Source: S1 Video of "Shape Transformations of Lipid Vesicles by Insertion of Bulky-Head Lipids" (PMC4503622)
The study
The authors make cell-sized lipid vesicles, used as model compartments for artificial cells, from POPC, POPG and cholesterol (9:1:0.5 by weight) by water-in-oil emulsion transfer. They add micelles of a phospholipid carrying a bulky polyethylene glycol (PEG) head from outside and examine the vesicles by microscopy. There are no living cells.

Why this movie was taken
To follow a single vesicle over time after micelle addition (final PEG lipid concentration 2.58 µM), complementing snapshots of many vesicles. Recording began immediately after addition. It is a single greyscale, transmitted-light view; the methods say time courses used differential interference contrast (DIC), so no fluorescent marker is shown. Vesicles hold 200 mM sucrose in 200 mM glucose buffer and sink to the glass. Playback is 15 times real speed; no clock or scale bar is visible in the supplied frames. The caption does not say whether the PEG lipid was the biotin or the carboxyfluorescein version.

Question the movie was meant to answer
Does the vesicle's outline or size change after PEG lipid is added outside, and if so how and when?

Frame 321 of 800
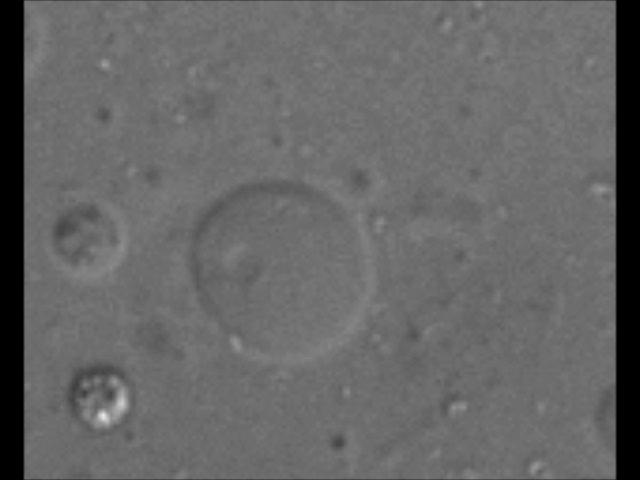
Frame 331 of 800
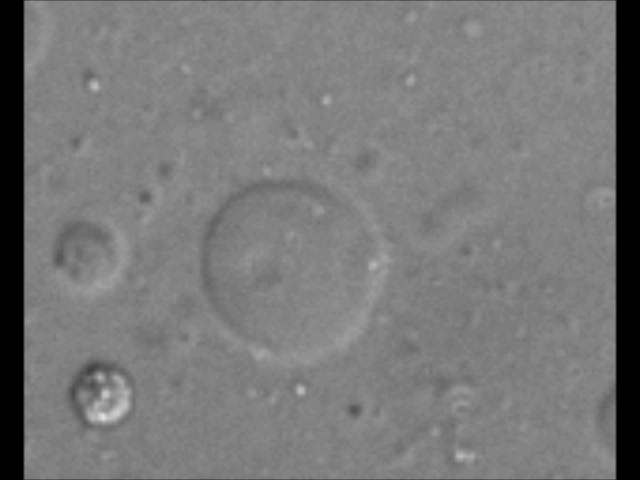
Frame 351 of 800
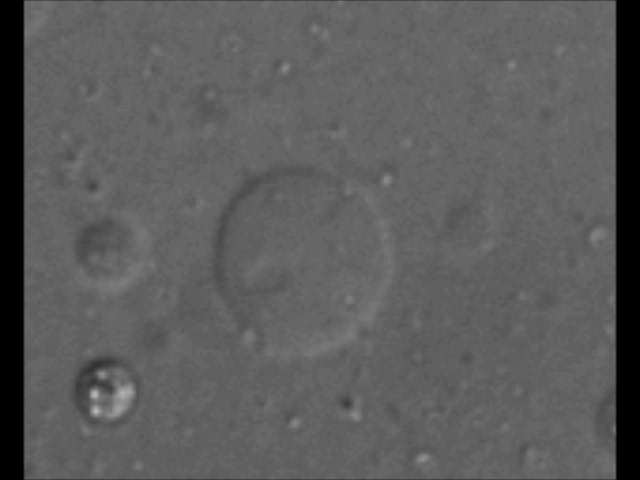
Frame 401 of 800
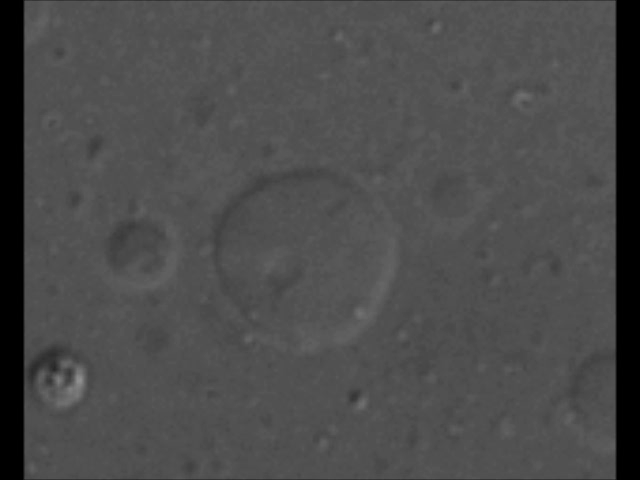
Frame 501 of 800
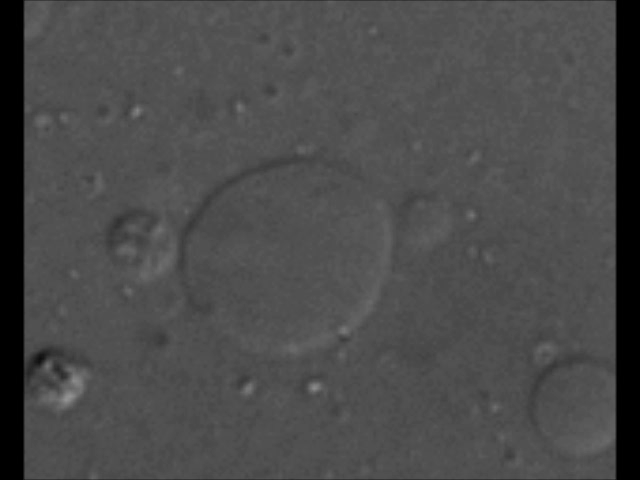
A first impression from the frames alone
The area budget hints that an inward store was exchanged for an outward bud. Frames: the lumen body, where it looks like a disc (around 317-362), is roughly a quarter of the vesicle's diameter, and the later outward bud is roughly 30%. Treated as spheres, both would hold membrane of the same order (about 6-9% of the parent's area), close to the roughly 8% excess estimated for the capsule. Inference: the vesicle may have gained little total area and instead moved stored membrane from an inward to an outward compartment. The blurred size and unknown membrane nature of the lumen body make this match suggestive only.

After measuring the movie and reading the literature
Inward pocket vanishes as the vesicle widens
In the one lipid vesicle followed here, a small inner pocket that looks filled with outside fluid vanishes just as the vesicle suddenly widens, so some of the membrane used for later shapes may have been stored inside, though the pocket holds only about half of what the later outward bud needs.

Was the membrane of the late outward bud new, or already stored inside? This rests on one vesicle in one movie, with no membrane dye, no depth information and no control movie. Cause, membrane identity and total area are therefore untested.

The proposed equal exchange fails on size. The inner body has a radius of about 18 px and the bud about 26.5 px, against a parent of 82-86 px. The bud needs roughly twice the body's membrane, and it forms some 150 s after the body has gone.

The body itself is real. It is found in 13 of 13 independent images from file frame 281 to 401, about 140 to 200 s, and a matched filter separates it from earlier and later frames. Its shading is informative. The sucrose-filled vesicle is dark at upper left and bright at lower right; the body is reversed in all 13, with contrast of the same order. The bud shows the normal sign in all six usable fits. A pocket of outside-like medium fits; a lipid particle or oil droplet, which would be high-index, does not. An open fold and a closed inner vesicle cannot be told apart.

The timing is the interesting part. The body is last seen at 401 and gone at 411, and projected area rises 29% within about 10 s. A granular neighbour shows no unusual change across that step. For a constant-volume spheroid the widening needs at least 2.8% extra membrane; the pocket holds about 4.6%. It could pay for the jump, but full opening would predict 41%, and this is a single coincidence.

The reader's 8% capsule excess is confirmed at 7.5%, but only relative to a sphere of the capsule's own volume. Reduced volume runs about 0.93 with the pocket, 0.90 in the capsule and 0.89 when budded. Measured area does not rise; taken literally it falls 4-8%, and volume falls 10-17%. Focus moves the apparent edge by several percent, so a modest area gain or real water loss, as the paper proposes, remains possible.

The paper reports the outward series only. Fig 2 skips from 0 to 235 s, and the text sets the observed shapes against cavity shapes. Yet S1 Fig orders stomatocyte, oblate, prolate and bud by rising area difference, and the 'before' vesicle in Fig 1 carries an unremarked dye-excluding spot, absent from the budded 'after' image. The nearest known paper opened shows prolate-to-bud change with true area gain; inward stores in charged vesicles are also known. I found no report of pocket loss coinciding with widening after PEG lipid. It is a lead, not a demonstration.

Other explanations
1. Closed inner vesicle of outside-like medium that fuses at the jump (15-20%). For: same optics, same area budget. Against: stays ~31 px left of centre (x SD 4.6 px, 13 samples) and has tailed or crescent shapes at 351, 391, 401. Not excluded.
2. Solid lipid particle or oil droplet (4%). For: paraffin is used in preparation. Against: should be high-index and strongly contrasted; sign is reversed in 13 of 13.
3. Focus or an object leaving the focal plane (10%). For: focus drifts; pocket appears as a neighbour sharpens at 261-271. Against: 13 consecutive samples, definite size, no unusual neighbour change at loss. The right-edge vesicle is clipped by the frame, so its radius could not serve as a control.
4. Pocket incidental; excess comes from water loss and/or inserted lipid (30%, overlaps the others). For: measured volume falls 10-17%; v falls ~0.93 to ~0.90; pocket pays half the bud; paper's Fig 7 v goes 0.94, 0.94, 0.78, 0.83. Against: 29% widening within ~10 s of pocket loss (1 event; coincidence possible).
5. Numerical coincidence of reader's sizes: upheld in the sense that the close match disappears on measurement.

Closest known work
Nearest, opened: PMC6096984. Quasi-spherical giant vesicles go prolate, then expel an outward bud when a photoswitch raises area (>5%) and spontaneous curvature at constant volume. Same: prolate-to-bud and area accounting. Differs: real area gain; no inward pocket lost.
PMC4503622 (source, opened): same movie and outward series; no pocket or budget.
PMC6081385 (passages opened): charged vesicles look spherical while inward buds and tubes hold area. Same: hidden inward store. Differs: electroformed, deflation-driven, no opening by PEG lipid.
PMC9878720 (passages opened): leaflet loaded decides stomatocyte or dumbbell. Differs: no inward-to-outward conversion in the passages read.
Not opened, abstracts only: PMC10598287 (lysolipid budding of small daughters); PMC10859933 (osmotic cycles and area regulation).
Left as new: one time-resolved case of pocket loss coinciding with the first widening after PEG lipid.

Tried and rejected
One-to-one match of pocket and bud: tested, not upheld.
Polar outline tracing failed on elongated shapes; replaced by tracing along normals (frame 1 poorly fitted, not used).
Sphere fits at body 281 and 291 and bud 781 and 791 are unreliable; parent fits after 411 are meaningless because the shape is no longer spherical.
Axisymmetric area/volume for 411-521 assume the wrong axis and are not used.
A diagonal line inside the vesicle at 181-241 did not survive averaging.
Diffusion as proof of tethering: dropped, scale bar unlabelled.
Small-neighbour polarity control: usable in only 5 of 9 samples. Right-edge vesicle as size control: clipped by the frame.

